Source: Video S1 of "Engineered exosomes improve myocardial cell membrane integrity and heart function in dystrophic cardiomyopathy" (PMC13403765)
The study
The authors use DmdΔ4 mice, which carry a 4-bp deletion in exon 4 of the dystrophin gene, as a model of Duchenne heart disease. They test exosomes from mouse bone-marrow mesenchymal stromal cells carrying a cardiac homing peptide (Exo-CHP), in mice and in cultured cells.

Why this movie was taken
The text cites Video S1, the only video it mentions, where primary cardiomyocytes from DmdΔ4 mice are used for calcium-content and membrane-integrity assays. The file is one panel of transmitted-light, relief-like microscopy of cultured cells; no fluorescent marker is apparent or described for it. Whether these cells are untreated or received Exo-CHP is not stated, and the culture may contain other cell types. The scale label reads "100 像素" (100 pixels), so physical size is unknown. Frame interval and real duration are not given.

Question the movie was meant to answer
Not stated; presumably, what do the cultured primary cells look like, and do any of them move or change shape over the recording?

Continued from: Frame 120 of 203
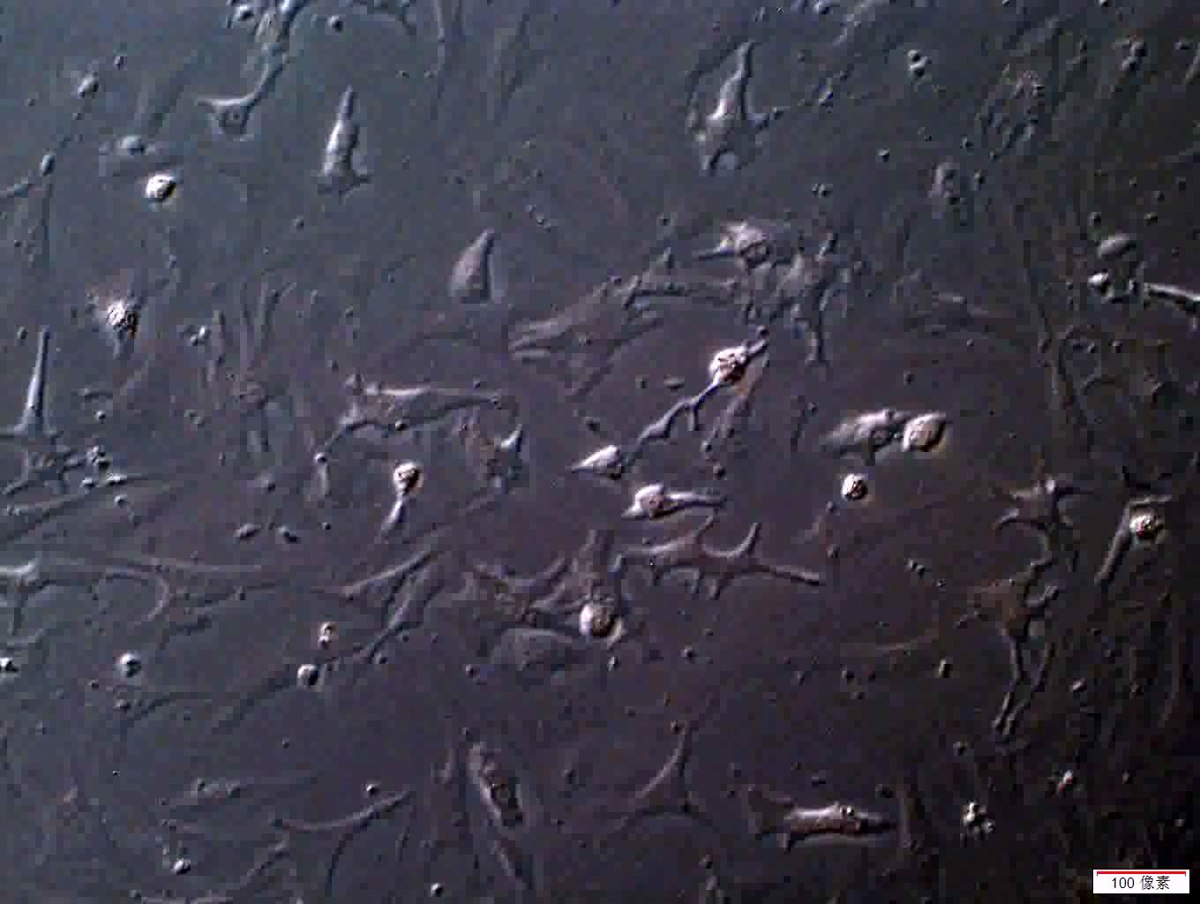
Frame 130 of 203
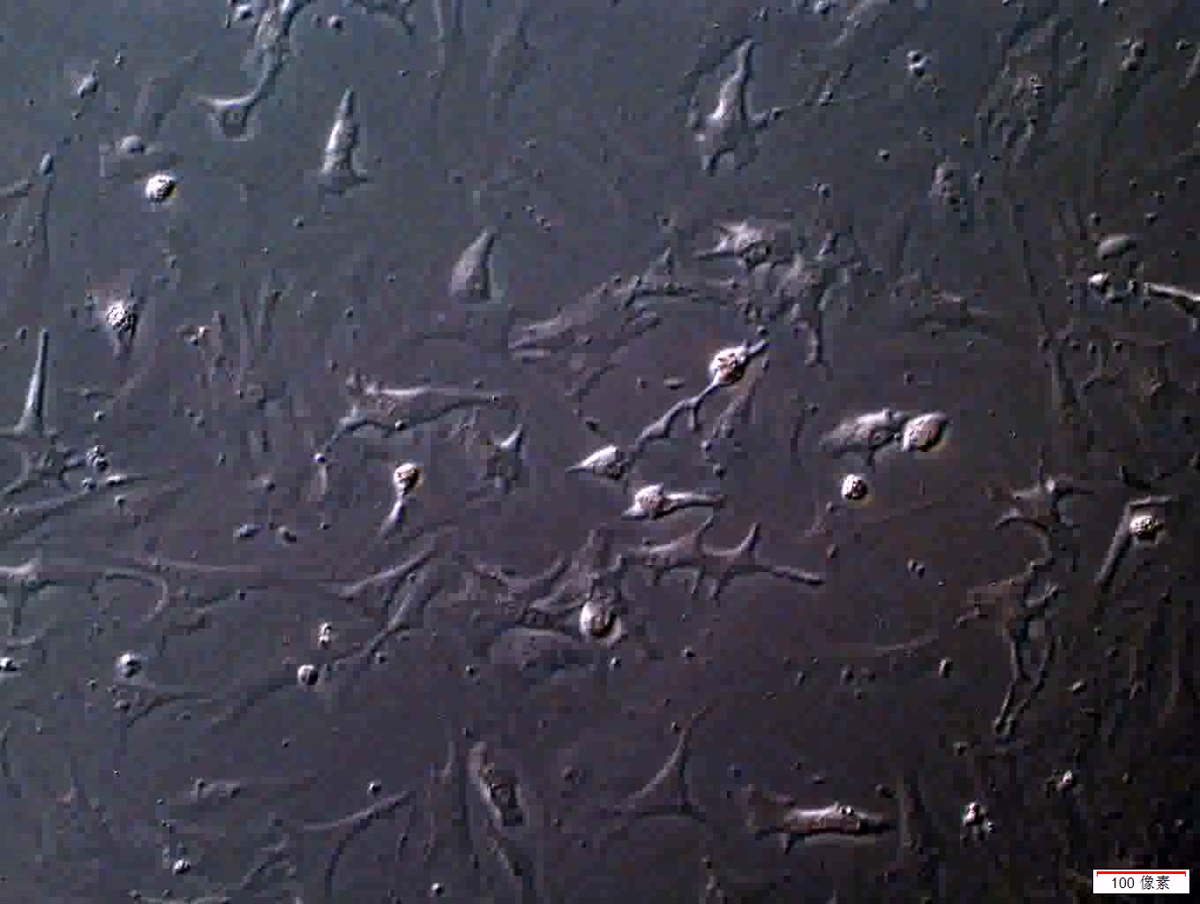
The branched cell beats strongly at 128 after about ten frames with no clear shift, and its cone-shaped neighbour moves with it. That full-sized beat shows that its contractile machinery and contacts are intact, so the weaker movements just before need not mean failing contraction. The pause could be a missed excitation or weak beats lost to compression. The spindle, round and spiny cells shift at 130 without the branched cell moving clearly, so the two groups are not locked together here.

A very flat cell bearing long, near-parallel ridges stays still beside this activity. The ridges are probably folds or tension-bearing edges of a thinly spread, fibroblast-like cell, and their steady position suggests that protrusion and retraction are balanced or too slow to see. A granular, rounded cell next to it, with a short tapered foot and ragged rim, neither twitches nor rounds further, so it may be poorly spread or injured without visible progression.

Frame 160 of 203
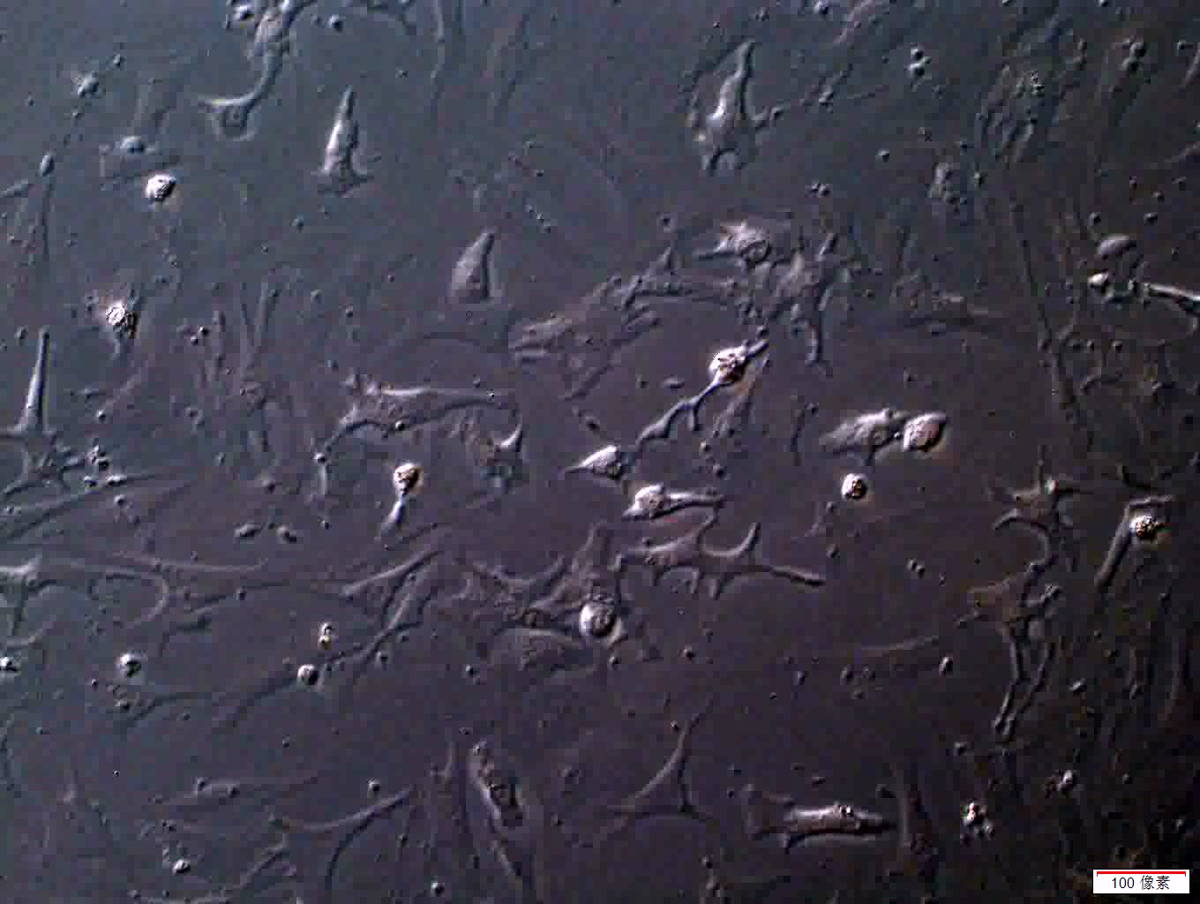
The beating groups stay active. The branched cell and its cone-shaped neighbour shift at 137, 146, 150 and weakly at 156; the round and spiny cells shift at 148, 150 and 155. The one-frame order seen earlier is now less regular, so the link between groups is probably loose, or each is pacing itself. The marginal cell pulls its process back at 154, 75 frames after its last clear beat and about twice its earlier spacing of 34–37 frames; it may have skipped a beat, or one may have been hidden by compression. Another elongated, compact cell twitches once, at 147.

The formerly beating elongated cell keeps a concave edge strung between its anchored ends, so resting cortical tension remains matched by adhesion although its twitches have ceased. Below it, the cell on a single stalk keeps its stalk length and granular outline, neither beating nor detaching. Beside the curved marginal cell, the soft-edged patch has crept up to the cell body. Surface texture lost from flat cells fits compression, not thinning.

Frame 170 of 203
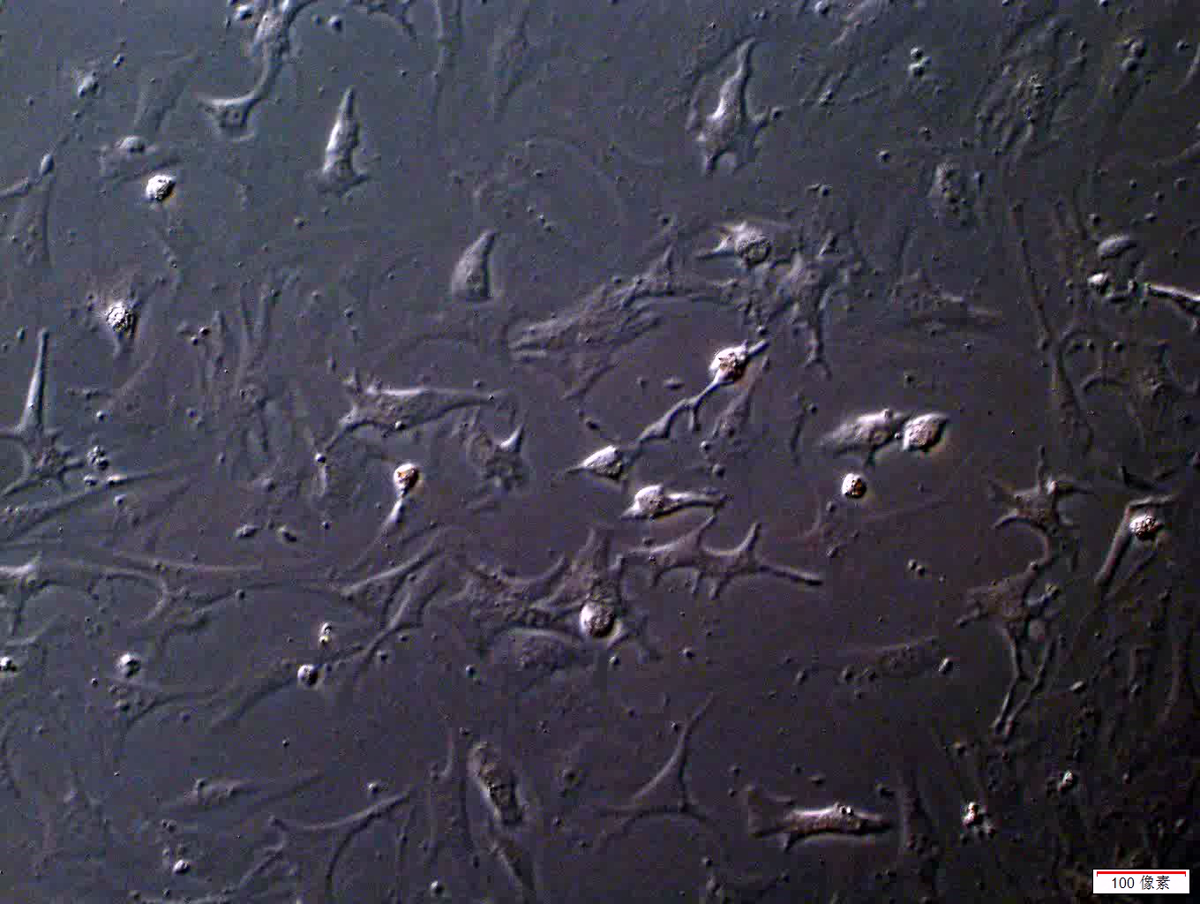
Beating is clear in several separate places. The branched cell, its cone-shaped neighbour and the fan-like flat cell shift together at 164 and 168 and again at the end. The spiny cell and the round cell beside it move at 164 and, strongly, at 168. The spiny cell is flat, yet it moves with every clear beat of its group, so a flat, pointed shape does not exclude a myocyte; it could also be a passive cell being tugged.

The flatter cell of the touching pair twitches at 166, its first clear beat since 69, and the rod-like cell twitches in the same frame. They lie apart and have seldom coincided, so this is probably chance. Both recover over the next few frames, showing that long silence had not made them inexcitable.

Fine detail returns abruptly in the last frame with compression and shows again that thin cells occupy some apparently bare dish: beside the spiny cell, a very flat cell has a granular patch, probably its organelle-rich centre, with thin cytoplasm tapering away.

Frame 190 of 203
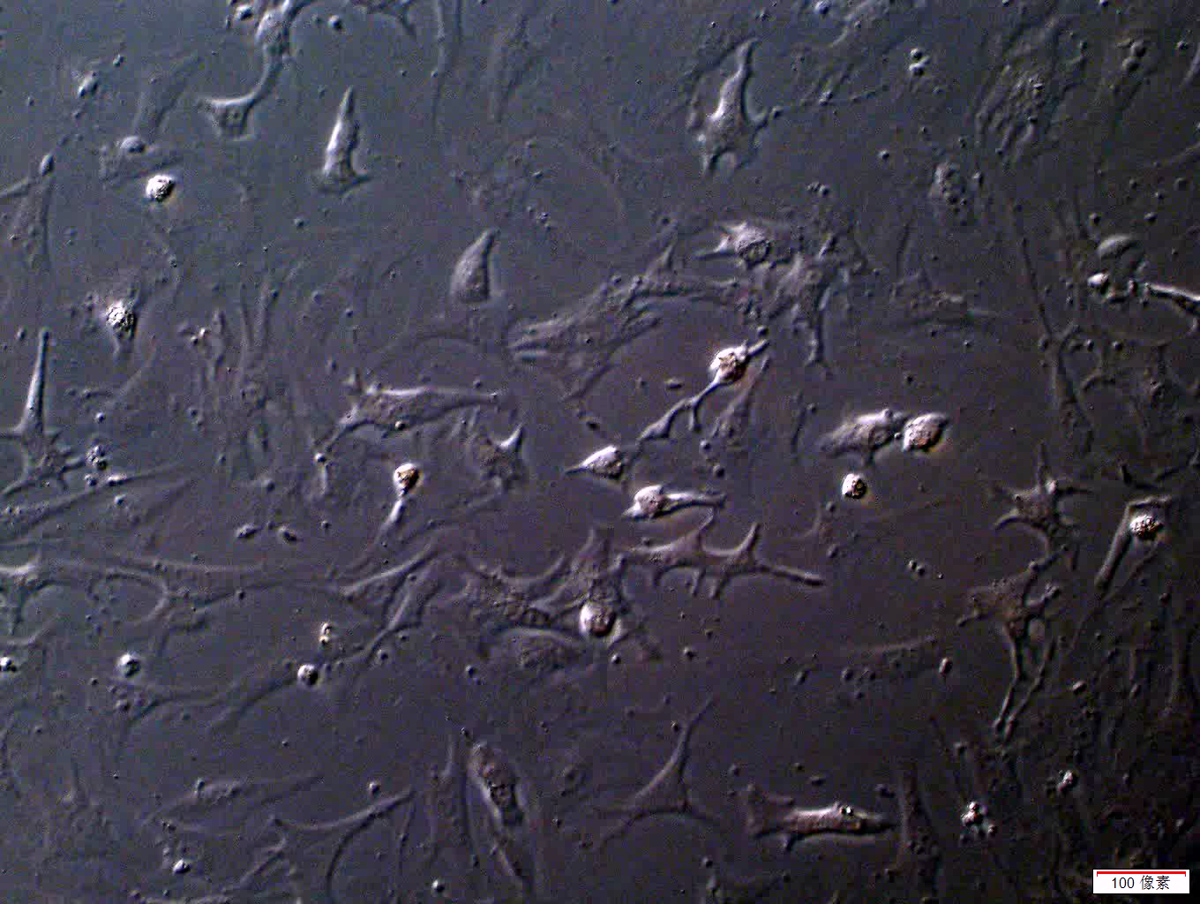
The main groups keep beating with intact attachments. The branched cell and its partners shift at 175, 179–180, 188 and 190. The spindle, round and spiny group shifts at 175, 180, 186 and 190, so three of these beats fall together or nearly so. The flatter cell of the touching pair twitches at 183–184, much sooner than its previous gap of 97 frames, while the rounder partner stays still. Its irregular timing suggests an unsteady trigger, such as erratic automaticity or spontaneous calcium release, which shape cannot separate.

The elongated cell and its ragged neighbour remain silent. Around the elongated cell a faint, broad arc keeps its curve, probably the edge of a very thin lamella, its own or an underlying neighbour's, so no spreading or retraction is apparent. A small rounded cell at the end of a row of tiny beads, next to a spread neighbour's slender process, also stays put. The beads may be remnants of a thin process or debris caught along the edge, and they show no active fragmentation.

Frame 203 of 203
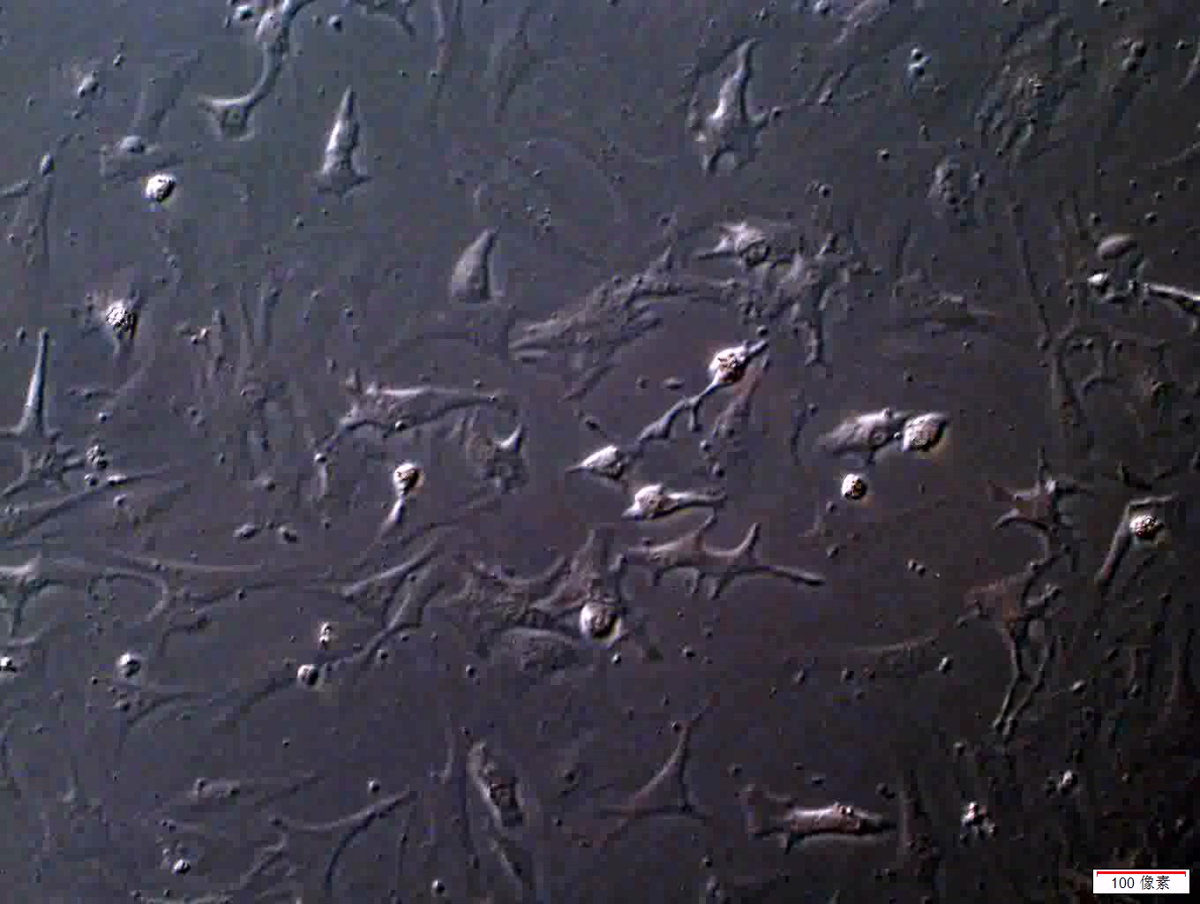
The culture ends with several cells still beating. The marginal cell pulls back its process at 194, the rod-like cell twitches at 196, and the branched cell shifts at 197 and 200; the round cell of the other group moves at 198. Each returns toward rest without losing its attachments. The elongated cell and its ragged neighbour, active until 57, have not resumed, and the stalked round cell never visibly beat.

Across the recording, brief, repeated, reversible shifts identify probable myocytes better than shape does: they include a rounded cell, compact spindles and a granular rod, and flat cells move in step with some of them. Spontaneous activity of this kind is known in neonatal mouse heart cultures (PMC9541716). The still, flat cells are probably fibroblast-like, but silent myocytes cannot be excluded. Beating means repeated strain on membranes that would lack dystrophin if the culture is as presumed; no beating cell visibly rounds up or detaches, although small leaks would not show. Calcium load, membrane leakage and any treatment effect remain unresolved, and without the frame interval no beating rate can be given.

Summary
In a beating cardiomyocyte, depolarization admits calcium, the sarcoplasmic reticulum releases more, and sarcomeres shorten until calcium is cleared. Dystrophin links cortical actin to the matrix and helps the membrane survive that strain; other work shows that its loss destabilizes the membrane and raises calcium entry (PMC9675567). This unlabelled culture reports only shape and movement.

Most outlines look fixed, but several cells beat with very small shifts, often lasting one frame. A rounded cell with a branched process moves with a cone-shaped neighbour and a fan-like flat cell (for example frames 14, 18, 45, 87, 128, 164, 188). A compact spindle-shaped cell moves with the spiny and round cells (13, 28, 34, 58, 64, 86, 168). An elongated cell and its ragged neighbour beat until frame 57, then stop. A marginal cell twitches at 8, 45, 79, 154 and 194, a rod-like cell at 23, 166 and 196, and the flatter cell of a touching pair at 34, 49, 69, 166 and 183. A curved marginal cell twitches often. Many other cells, including the stalked round cell, stay still, so this is not drift. No cell visibly crawls, newly blebs or detaches; one small granular cell turns and shifts slightly between about frames 44 and 90. Fine detail comes and goes with compression, especially from about 110 to 168, where weak beats may be hidden.

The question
The movie answers the presumed question: it shows spread, branched, compact and granular rounded cells, and several of them move by beating. Brief, repeated, reversible shifts identify probable cardiomyocytes, as spontaneous contraction is known in neonatal mouse heart cultures (PMC9541716). Flat cells that move with a group may shorten themselves or be tugged. No striations are seen, and a still cell may be a silent myocyte. Beating rate cannot be given, because the frame interval is unknown, some frames are held, and single-frame beats may be undersampled. Lasting migration is not seen, but slow migration cannot be excluded. Calcium content, membrane integrity and any Exo-CHP effect are not answered.

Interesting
Through about frame 90, the branched group often beats one frame after the spindle group (13 then 14, 28 then 29, 58 then 59, 64 then 65, 74 then 75, 86 then 87), sometimes in the same frame (45, 83) and sometimes not at all (34). Later the order is less regular. Excitation may cross a weak link from one group to the other; my confidence that they are coupled is moderate, and in the mechanism low. Fast voltage or calcium imaging, a gap-junction blocker and blebbistatin would separate electrical from mechanical coupling.

The elongated cell and its neighbour stop together after frame 57 without visible hypercontracture. They may have lost a shared pacemaker, failed to excite, or be resting between bursts; confidence is low. Calcium imaging with pacing would show whether they can still respond, and a membrane-impermeant dye whether they leak.

Beating and still cells share the dish, so whole-dish calcium or leakage readings would mix cells under different mechanical load, and probably different cell types. Scoring each cell's dye uptake against its beating, with troponin T and vimentin staining afterwards, would test whether repeated contraction is what damages dystrophin-deficient membranes.

